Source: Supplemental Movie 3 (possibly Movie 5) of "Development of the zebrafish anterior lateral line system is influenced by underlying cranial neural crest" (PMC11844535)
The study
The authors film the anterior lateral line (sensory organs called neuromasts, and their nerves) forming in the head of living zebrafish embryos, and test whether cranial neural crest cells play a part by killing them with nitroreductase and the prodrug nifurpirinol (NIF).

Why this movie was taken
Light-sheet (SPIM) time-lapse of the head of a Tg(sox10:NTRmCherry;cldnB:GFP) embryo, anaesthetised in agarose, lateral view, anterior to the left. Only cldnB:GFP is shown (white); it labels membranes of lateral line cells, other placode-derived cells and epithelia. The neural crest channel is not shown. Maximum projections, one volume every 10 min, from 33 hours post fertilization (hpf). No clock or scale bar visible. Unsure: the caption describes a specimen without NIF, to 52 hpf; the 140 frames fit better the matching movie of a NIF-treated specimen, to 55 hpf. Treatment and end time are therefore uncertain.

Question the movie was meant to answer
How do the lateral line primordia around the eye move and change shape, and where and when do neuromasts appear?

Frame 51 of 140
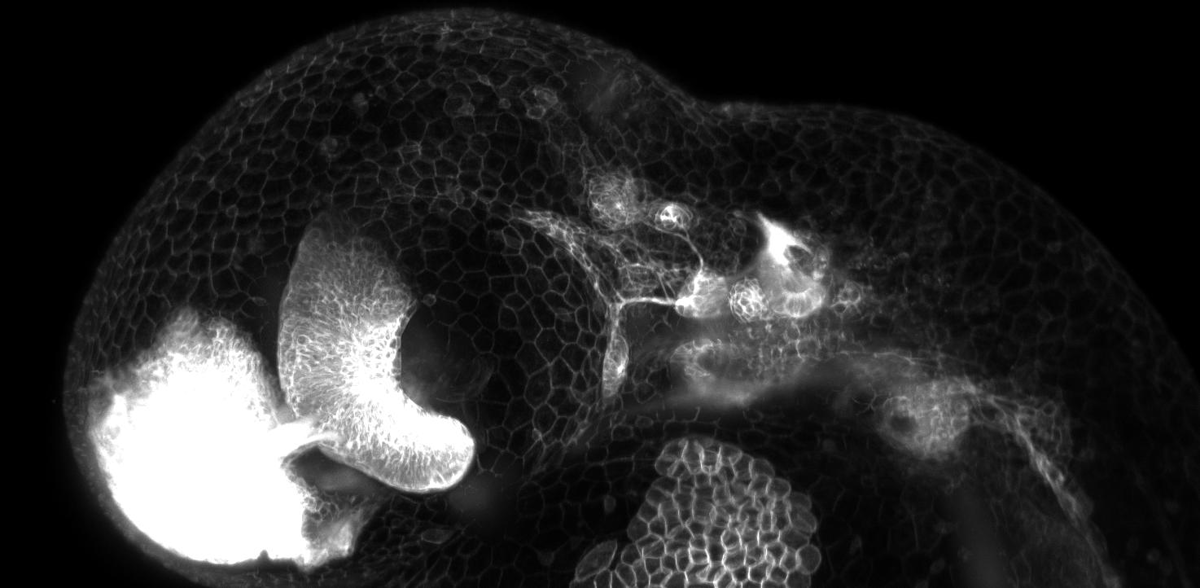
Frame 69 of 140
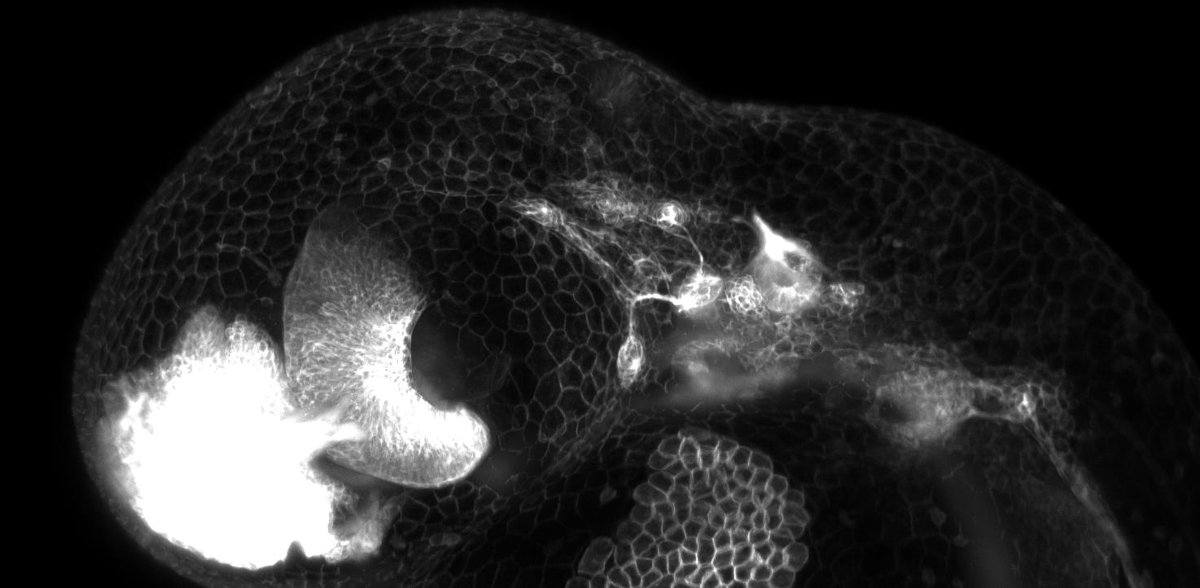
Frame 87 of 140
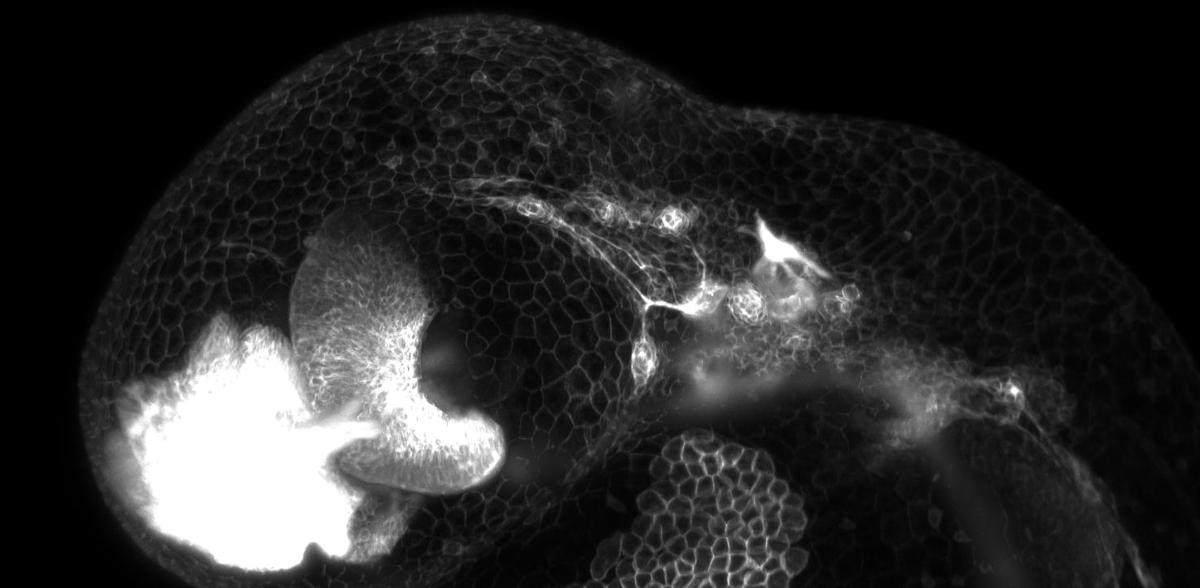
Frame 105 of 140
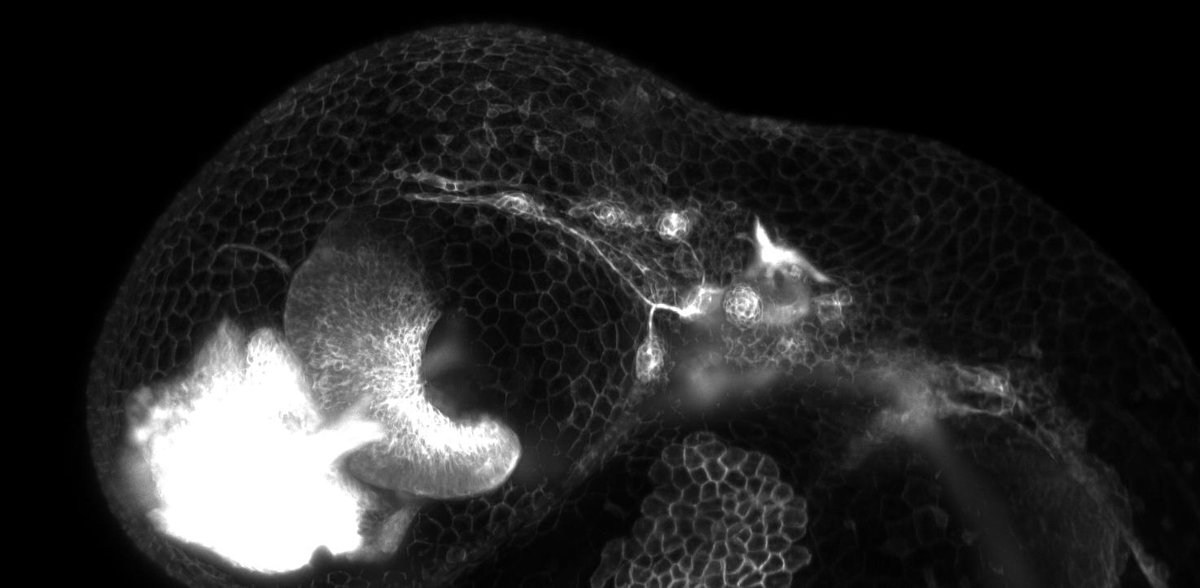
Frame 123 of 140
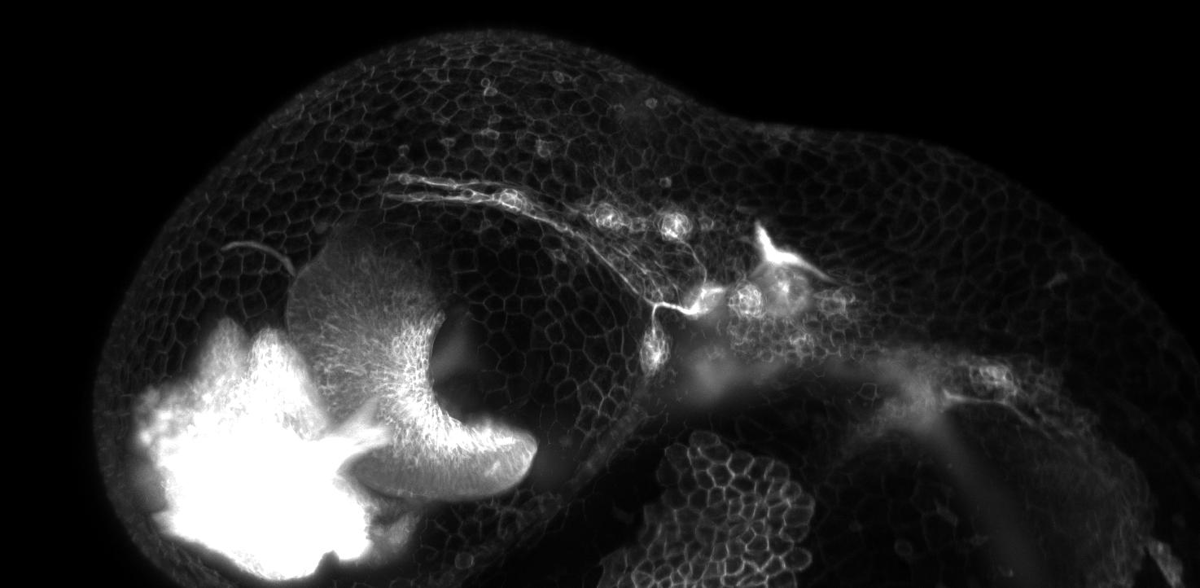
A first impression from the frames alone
A stalled infraorbital primordium shortens, rounds up and makes a ring without going under the eye. Seen: the lower finger lengthens into a teardrop on a narrow neck (about frames 48-56), shortens to a compact oval by 69-87, and opens into a small ring by 140. It never passes below the eye. Inference: organ assembly may not depend on continued migration, and may even be favoured once forward movement fails, with cells piling up and constricting apically. Known: in the posterior lateral line, rosettes normally form within a migrating primordium. Alternatives are general delay, loss of crest-derived substrate, or NIF toxicity. Treatment status is itself inferred.

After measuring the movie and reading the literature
Known stalled organ bud behind the eye
In one fish embryo whose neural crest cells were killed, the lower stream of sensory-organ cells stops behind the eye and rounds into one organ, a stall the authors already describe; untreated embryos also make an organ there at about that time.

What could not be tested comes first. No movie blocks migration without killing crest, none shows hair cells, and only one treated embryo was filmed. Cause and mechanism therefore stay open.

The first reader's description holds in that one embryo (1 of 1). The lower stream of lateral line cells grows down behind the eye until about frame 50, forms a teardrop on a thin neck, then becomes a compact oval. Its length falls from 59 to 41 px at a width near 27 px, and one brightness-scaled threshold agrees; two stricter ones were unstable. The tip draws back from 97 to 67 px below the nerve, with some contribution from head rotation. Fading accounts for part of the area loss.

The treatment is settled: the movie matches Figure 8, the crest-killed embryo, and its colour version is full of rounded crest debris. The posted files are permuted; media-1 and media-5 show untreated embryos.

The idea that organ assembly needs no continued travel is partly supported, since the oval goes on compacting after it stops. The idea that the stall triggers assembly is not. A bright internal focus is present by about frame 40, before the stall. Both untreated embryos (2 of 2) also form an oval neuromast, IO4, behind the eye although their lines extend. 

One result goes against calling the timing normal. The focus is clear at about 38-39 hpf in the treated embryo, but plateaus at about 43 hpf in the untreated light-sheet embryo. The otic organs, by contrast, formed later in the treated embryo by the authors' times. Glare and different objectives make this comparison weak, but earlier assembly is not excluded. Nor is another identity: the oval contains the leading tip, so it could be the leading cluster held short of its place. Its name, IO4, rests on position.

The source paper reports the event: IO4 condensing by 42.7 hpf, complete stall by 46.3 hpf, no passage below the eye. Fixed treated fish keep short lines to 120 hpf, and three of six treated specimens in Figure 6 show a support-cell-positive organ behind the eye with the infraorbital nerve labelled. The authors state there was no generalised toxicity, and discuss lost substrate or signal.

In the trunk, slowing the leading cells is known to fuse rosettes, whereas stalled eya1-deficient primordia deposit fewer organs. What is left as new is small: a shortening curve, and a focus that precedes the stall, in one projected embryo. The finding is real and already published by the authors.

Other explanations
(1) The oval is the leading, IO2-like cluster held up short of its place rather than true IO4: for, it holds the leading tip, and in controls IO2 condenses first (37 hpf), which would fit the early focus; against, position and the authors' label only. Untested; 15%. (2) Failure to extend hastens organ assembly: for, the earlier focus and the earliness relative to O1/O2; against, focus precedes the stall, and glare and optics differ; 10%. (3) General delay: against, no forward movement for about 14 h after f50 and fixed NIF fish to 120 hpf keep shortened lines (n=10-16 per stage); for, O1/O2 are late in this fish; 3%. (4) Imaging artefact as the whole explanation: cannot give length loss at constant width under two thresholds, though fading and rotation contribute; 2%. 
Separate question, cause of the stall: drug toxicity rather than crest loss, about 10%; the paper states no generalised toxicity and kept siblings lacking the transgene as controls, and trunk migration is normal in NIF fish, but I saw no such sibling for this line. A distal stream hidden out of focus: the faint band below the oval resembles the skin-cell crease seen by nuclei in an untreated fish; not tested in depth.

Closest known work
Nearest: PMC11844535 (opened), same specimen and event; left as new are only the length curve and that the bright focus precedes the stall. PMC12824826 (opened passages): same laboratory; tabulates IO4 as embryonic (3 dpf, from Iwasaki 2020) from the migrating infraorbital primordium; later growth. PMC12190344 (opened passages): in the trunk primordium, slowing leading cells makes rosettes fuse, and models cluster without migration; same idea, other line and perturbation. PMC11459259 (opened passages): stalled eya1-deficient trunk primordia deposit fewer organs. PMC12256200 (published source) could not be opened; Iwasaki 2020 not found.

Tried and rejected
My first draft said the stall did not hasten assembly; the contrast test did not bear that out and the claim is withdrawn. Local thresholds 0.5 and 0.6 were unstable. Control IO4 could not be segmented before about frame 65 (glare). Control IO2 served as a positive case for the segmentation (38-45 px, aspect 1.7-2.0). Confocal stream length broke into pieces and was not used. Pixels were not calibrated, so sizes are not compared between specimens.

